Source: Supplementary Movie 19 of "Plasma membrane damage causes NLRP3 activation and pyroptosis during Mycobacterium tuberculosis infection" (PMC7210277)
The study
The authors infect human THP-1 macrophages (a monocyte line differentiated with PMA) with Mycobacterium tuberculosis (Mtb) and use live single-cell imaging to study how the bacteria affect host membranes, inflammasome activation and cell death.

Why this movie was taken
It follows a membrane-damage reporter together with a dye for membrane permeability. The cells express mNeonGreen-ALG-2 (green), a calcium-binding protein used as a reporter of plasma membrane damage. Propidium iodide (magenta), a membrane-impermeable dye that binds RNA and DNA, is in the medium, so signal inside a cell means dye has entered it. Mtb express BFP (blue). Confocal time-lapse with two side-by-side panels, apparently the same field: green on the left, magenta on the right; blue seems to be overlaid, but this is not stated. The printed clock runs from 0.0 to 74.5 min over 150 frames, about 0.5 min apart; how clock zero relates to the time of infection is not stated. Scale bar 10 µm.

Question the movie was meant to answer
How do the distribution of ALG-2 and the propidium iodide signal in the cells behave over time during Mtb infection, and are the two related in place or time?

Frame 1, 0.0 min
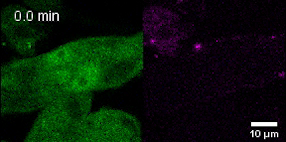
These are human macrophages whose plasma membrane normally holds cytosolic calcium far below the level outside and keeps propidium iodide (PI) out. ALG-2 is a soluble penta-EF-hand protein. In other systems, calcium makes it bind damaged membrane and recruit ALIX and ESCRT-III for repair [PMC9436306, PMC10907313]. Mtb can injure host membranes, in other work largely through its ESX-1 secretion system and surface lipids. The experiment therefore asks whether ALG-2 gathers where and when the membrane leaks, and whether PI entry stays local or spreads through the cell.

At clock zero the large elongated macrophage appears intact: ALG-2 is spread through the cell without distinct patches at its edge, and its interior is nearly free of PI. The denser ALG-2 at its centre, broken by dark holes, is probably a lobed nucleus with nucleoli. The cells below it look similar. A few PI puncta already lie along the large cell's margin; they could be dye entering at tiny lesions or nucleic acid debris stuck outside, and one frame cannot separate these. The neighbour above is different, with diffuse PI throughout much of its body, weaker ALG-2 and a small ALG-2 focus, so its membrane has probably been compromised already. No bacteria are clearly discernible here, so contact with Mtb cannot yet be assigned.

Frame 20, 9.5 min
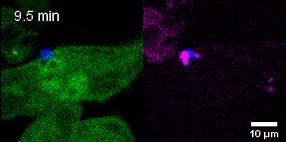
The large macrophage now has Mtb at its margin and is probably starting to engulf them, with no sign yet that its membrane is breached. A BFP-positive clump comes into view just outside the cell edge at about 5 min, possibly by moving into the focal plane. By 9.5 min it overlaps the margin, with ALG-2-containing cytoplasm around its inner side.

The PI spot at this site brightened by 1.5 min, before BFP was visible, then slid several micrometres along the cell edge toward the compromised neighbour, staying at the margin while the Mtb pressed in beside it and more PI-positive lobes appeared. It therefore probably marks nucleic acid debris or dead, BFP-poor bacteria outside the cell, making the lesion suggested earlier less likely for this spot. Consistent with that, PI has not spread into the cytoplasm, and ALG-2 stays diffuse with no new patch at the contact; a small or brief leak cannot be excluded.

The compromised neighbour keeps its diffuse PI, somewhat stronger, and its ALG-2 focus, while unstained, probably vacuolar spaces become clearer.

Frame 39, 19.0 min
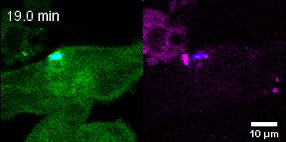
The large macrophage begins to leak at its Mtb, then recruits ALG-2 to the membrane around them. By 11-13 min the BFP-positive clump sits within the cell outline and diffuse ALG-2 is as strong over it as around it, so cytoplasm now surrounds or overlies the bacteria. A faint PI haze then builds inside the cell: by 17 min it has roughly doubled within 2-6 µm of the Mtb and risen less farther away, while the neighbours below and the medium stay unchanged. Dye is thus probably already seeping in slowly from this side.

ALG-2 shows no local excess through 18.0 min, then appears as a patch over the Mtb at 18.5 min and is strong by 19.0 min, while the rest of the cell keeps its diffuse pool. So sudden a change suggests calcium entering through a breach and ALG-2 binding nearby membrane. Perhaps the first lesions were too small or brief to raise local calcium enough, whereas PI accumulates on nucleic acid. Whether the membrane is plasma membrane or a forming phagosome cannot be told.

The brightest PI bodies separate from the Mtb and stay at the gap between cells, so they are probably extracellular debris; small PI spots on the bacteria may be permeable bacteria. The compromised neighbour extends PI-positive lobes toward the debris.

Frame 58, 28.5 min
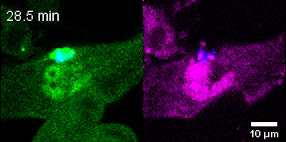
The large macrophage now loses its permeability barrier where the Mtb sit. Its ALG-2 patch dips briefly at 19.5 min, then enlarges sharply from 20.0 min, and in the same minute the faint PI haze becomes a steep influx; by 22 min PI fills the adjacent part of the nucleus. PI then reaches the far nuclear lobe and spreads through the cytoplasm, so dye probably enters at the Mtb contact and is captured by nearby DNA and RNA. Two bright PI bodies match ALG-2-poor holes, probably RNA-rich nucleoli. ALG-2 recruitment thus follows the first slow leak but precedes the steep one by about 1.5-2 min, as if a small lesion widened.

PI reaching the cytosol favours a breach open to the medium, in plasma membrane or an unsealed phagosome. The ALG-2 patch persists, suggesting continuing injury or repair, though bound PI cannot show whether the hole remains open. Between 19.5 and 21 min the nuclear-to-cytoplasmic ALG-2 ratio rises from about 1.9 to 2.9, and ALG-2 between the nuclear lobes becomes mottled by 26-28 min. A cell-wide calcium rise could cause this: in another Mtb-exposed cell of this study, calcium dye brightened throughout as ALG-2 gathered at the clump, and nuclear ALG-2 became relatively stronger afterwards. Much ALG-2 is retained, arguing against complete lysis. Neighbours below stay PI-free.

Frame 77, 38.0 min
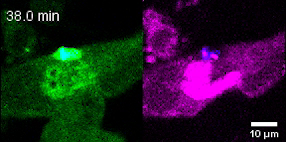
The large macrophage remains permeable, so repair has not restored its barrier. PI keeps accumulating in the nucleus: the lobe nearest the Mtb is almost uniformly bright by about 30 min, and the far lobe follows by about 35 min. Cytoplasmic PI rises by about half over these 9.5 min, so dye is still entering rather than just moving onto DNA. The saturated nuclear signal hides any later slowing.

ALG-2 stays concentrated around the Mtb, and the patch grows by roughly 15% and extends further along the cell edge, consistent with continuing calcium entry and attempted repair, though ALG-2 cannot show whether sealing succeeds. The cell keeps its outline and diffuse ALG-2, so it has not lysed outright.

The mottled ALG-2 in the PI-poor cleft between the nuclear lobes persists and brightens by about 10%. In other cells, calcium-bound ALG-2 binds Sec31A at ER exit sites [PMC10907313], a possible explanation here. Neighbours below still exclude PI, so the leak remains confined to the Mtb-contacting cell among these.

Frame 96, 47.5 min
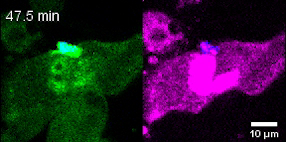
The large macrophage keeps taking up PI, so its barrier is still not restored almost half an hour after ALG-2 first gathered. Cytoplasmic PI rises by about a third, probably by binding RNA, while the saturated nucleus can no longer report entry. ALG-2 persists at the Mtb, but the nuclear and perinuclear pools fall by about a fifth, and the cytoplasmic pool by about 10-15%, between 41 and 43.5 min, then hold steady. The neighbour below keeps its ALG-2, so bleaching is unlikely; a short burst of leakage or a small focal shift fits such a step better than steady loss. The perinuclear mottling remains.

The Mtb now sit on the outer side of the ALG-2 patch, which lines their cell-facing side and extends along the margin. This favours injured plasma membrane or an open cup over a sealed phagosome, and might reflect outward displacement of damaged membrane, though no shedding is visible.

The cell's lower edge draws in slightly, becoming PI-rich at one end by 46 min; contraction or focus could contribute. The compromised neighbour loses its ALG-2 focus after about 43 min and forms a PI-poor bulge, probably a bleb or vacuole. Lower neighbours still exclude PI, even where one abuts the leaking cell.

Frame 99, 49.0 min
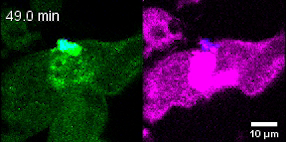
The large macrophage stays in its slow-leak state until about 48.5 min, then its leak quickens and its body draws in. Cytoplasmic PI barely changes at first and then rises by roughly 10-15% within the last half minute, a faster step than the gradual rise before it. Over the same 1.5 min the lower edge retracts by about 2 µm beneath the nucleus, most of it in that half minute, and the Mtb-bearing upper side shifts with it. Contraction or detachment together with worsening permeability would explain both, perhaps because enough calcium has now entered to drive contraction, though no calcium signal is imaged.

The soluble protein is still largely held. Diffuse cytoplasmic ALG-2 is unchanged, and nuclear ALG-2 dips by less than a tenth, only in the final frame. Perinuclear ALG-2 keeps the mottled pattern it already had, and no ALG-2 rim forms along the margin away from the bacteria. Recruitment therefore remains local: ALG-2 is strongest at the Mtb, which still appears to be the main injury, with no sign that damaged membrane elsewhere has begun to collect it. The lower neighbours retain diffuse ALG-2 and exclude PI.

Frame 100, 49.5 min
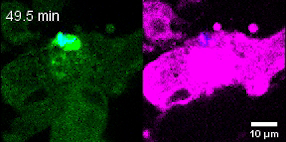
The large macrophage abruptly loses its remaining permeability barrier, passing within half a minute from slow leakage to cell-wide permeabilization. PI, which had risen gradually for nearly 30 minutes, now nears saturation across most of the cytoplasm. The neighbours below still exclude it, so this is not a general signal increase. The dye probably binds cytoplasmic RNA after entering through many new pores or a large rupture; the frames cannot show where it entered.

The cell also swells: two round, PI-filled blebs with faint ALG-2 appear beyond its upper margin, and its ends become rounder, enclosing a PI-poor space near the lower edge. This suggests the membrane is separating from its cortex under osmotic load, as in lytic death such as pyroptosis, though no inflammasome or gasdermin is imaged.

Soluble protein begins to go in the same half minute: nuclear ALG-2 drops by about 40% and the cytoplasm on one side by about a fifth, while the neighbours keep theirs, so the new openings probably pass protein as well as dye. ALG-2 stays concentrated at the Mtb, and no rim of ALG-2 forms elsewhere; calcium should now flood the whole cell, so perhaps too little soluble ALG-2 remains, or damage is too fast, for recruitment to show.

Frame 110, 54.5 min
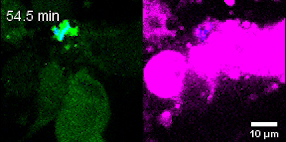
The large macrophage now dies lytically, losing most of its soluble protein while PI saturates nearly the whole cell. Its diffuse cytoplasmic ALG-2 is halved by 51 min and down to about 35-45% by 53 min, after which the fall slows and a weak pool remains. The nearer lower neighbour keeps its ALG-2, so bleaching is unlikely; the tagged protein (about 50 kDa) probably escapes through a large membrane rupture, leaving a fraction that is bound or trapped.

ALG-2 around the Mtb loses roughly 40% by 52.5 min and becomes ragged, with a few puncta just beneath at 54.5 min. What remains is tightly held, perhaps on membrane remnants or the bacteria, and no longer indicates active repair.

One end of the cell balloons into a smooth PI-filled sphere about 15-18 µm across as its PI-poor space disappears, consistent with swelling of membrane freed from its cortex; the cell's PI-filled outline enlarges by nearly a third. The earlier blebs drift away, so they are probably released vesicles; their faint ALG-2 suggests they sealed before the main leak.

The lower neighbours remain largely PI-free; the haze over their upper ends may be out-of-focus light. The compromised upper neighbour shows an ALG-2 focus again.

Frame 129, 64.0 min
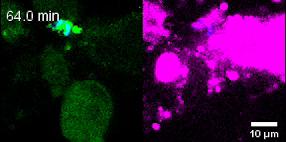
The large macrophage is now a ruptured corpse that shrinks and breaks up. Its ballooned end deflates from roughly 16-18 µm to 10-12 µm across. The bridge to the main body thins to a strand by 59 min and is no longer visible by 61 min, as the main body's adjoining end draws back. PI-positive strands below become rounded fragments. Leaking membrane that no longer holds osmotic swelling would explain this, though sinking out of focus could exaggerate the shrinkage.

ALG-2 stays concentrated at the Mtb, and a weak pool, about a third of the level before rupture, persists in the main body, so these fractions are stably bound or trapped rather than still leaking fast. PI-rich material beside the Mtb also extends, probably corpse membrane or debris.

The slimmer lower neighbour starts to move toward the corpse and Mtb: its front advances by about 6 µm from 56.5 to 64 min while its thin tail is drawn in by 61 min, as in a crawling cell retracting its rear. Its ALG-2 does not fall and its PI does not exceed the haze around it, so it is probably intact. The other lower neighbour rounds up without gaining PI, probably by losing adhesion.

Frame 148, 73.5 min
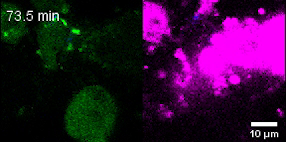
The slimmer lower neighbour keeps crawling, moving about 10 µm toward the Mtb and dead macrophage while its PI stays no higher than the debris haze around it, so it is probably alive rather than merely being pulled. By 70.5 min its body reaches the bacterial clump, perhaps to sample or engulf it, although uptake is not visible. A few ALG-2 puncta appear along its margin from about 65 min. They could be small, sealed membrane injuries or ALG-2-bearing debris from the corpse.

The corpse's detached PI-filled sphere collapses between 66.0 and 67.0 min, leaving fragments, so it probably burst rather than floated away. The main body's end then rounds outward amid PI haze, probably as soft remnants spread or settle into focus, since a ruptured cell should no longer swell osmotically.

The Mtb clump separates into two parts and keeps strong ALG-2 until about 71 min. BFP and ALG-2 then fall together, suggesting that the aggregate leaves focus rather than membrane repair finishing. The rounded lower neighbour keeps its ALG-2 and remains PI-free.

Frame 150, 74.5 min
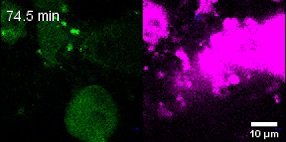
The system changes little in the final minute, so the corpse is not visibly remodelling further on this timescale. The slim neighbour stays beside the remaining Mtb and keeps its diffuse ALG-2 without clear PI in its body; BFP is faint, and uptake still cannot be seen. Its few marginal ALG-2 puncta persist without detectable dye entry, so they could be small or resealed injuries, or adherent debris. The rounded neighbour also remains intact.

The compromised neighbour is PI-positive yet still holds diffuse ALG-2, with a focus at its edge. The large macrophage passed through a similar state before losing its soluble ALG-2, so PI entry alone does not mean lysis.

Across the movie, then, a faint PI leak built up on the Mtb side first, ALG-2 gathered abruptly at the contact at 18.5 min, steep PI entry from that side followed within 2 min, and cell-wide rupture came about 31 minutes after recruitment. This links the two in place and time for one cell, probably through failed repair of a local lesion, but does not prove that the lesion caused the final rupture.

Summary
A macrophage keeps calcium low and PI outside its plasma membrane. ALG-2 binds membrane when local calcium rises, and in other cells it helps ESCRT proteins repair wounds [PMC9436306]. Here a large macrophage met a clump of Mtb by about 5-9.5 min, and its cytoplasm surrounded or overlay them by about 13 min. A faint PI haze then built up on that side by 15.5-17 min while ALG-2 was still diffuse. ALG-2 gathered abruptly at the bacteria at 18.5 min, probably marking a local breach. PI entry became steep at 20-20.5 min, reached the nearest part of the nucleus by 22 min, and nearly saturated both nuclear lobes by about 30-35 min. ALG-2 persisted at the contact, but the barrier did not recover, and cytoplasmic PI rose steadily. At 49.5 min PI abruptly flooded the cytoplasm, the cell blebbed and nuclear ALG-2 fell by about 40%. By 53 min more than half of its diffuse ALG-2 was gone, indicating lytic rupture. One end ballooned, and the corpse then fragmented and shrank. Two lower neighbours excluded clear PI throughout, so among these three cells only the one with early, evident Mtb contact ruptured.

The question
The movie answers this partly. In the large macrophage, ALG-2 and PI are related in place and time: a slow leak beside the Mtb comes first (compare 9.5 and 17 min), ALG-2 gathers there at 18.5-19.0 min, and steep PI entry from that side follows (20-22 min; established by 28.5 min). ALG-2 is thus not the earliest sign of leakage; it appears just before the leak worsens. The later distributions diverge. PI spreads because it binds nucleic acids, whereas the ALG-2 patch stays local and most of the soluble pool is lost from 49.5 min (compare 49.0 and 54.5 min). Persistent ALG-2 therefore does not mean that repair succeeded. This is one cell in apparently one optical plane. The upper neighbour was already PI-positive, with an ALG-2 focus but no discernible Mtb. The breached membrane, the calcium change and the cause of final rupture are not shown.

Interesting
1. Steep PI entry precedes the rapid loss of soluble ALG-2 by about 30 min. A small lesion may give way to a separate, larger rupture, perhaps through gasdermin D or through NINJ1, which swelling can activate in other cells [PMC10657445]. The two-stage leak is clear; the mechanism is a guess. Image differently sized dyes with calcium, adding ESX-1-mutant Mtb, NLRP3 inhibition, or gasdermin D or NINJ1 knockouts.

2. As PI entry steepens, ALG-2 rises in the nucleus relative to the cytoplasm (19.5-21 min) and becomes mottled between the nuclear lobes (by 26-28.5 min). A cell-wide calcium rise may recruit it to internal membranes such as ER exit sites; another Mtb-exposed cell of this study shows such a rise as ALG-2 gathers. The pattern is fairly certain, its identity uncertain. Test with a calcium dye in the same cell, Sec31A and lysosomal markers, and a calcium-binding-deficient ALG-2.

3. The slim lower neighbour draws in its tail, crawls to the Mtb by 70.5 min and carries ALG-2 puncta without clear PI. It may be drawn to the corpse or bacteria and suffer small, sealed injuries. Movement is fairly certain; attraction and injury are not, since puncta could be corpse debris. Track many neighbours in 3D, block purinergic signalling, and give dying and neighbouring cells differently coloured ALG-2.

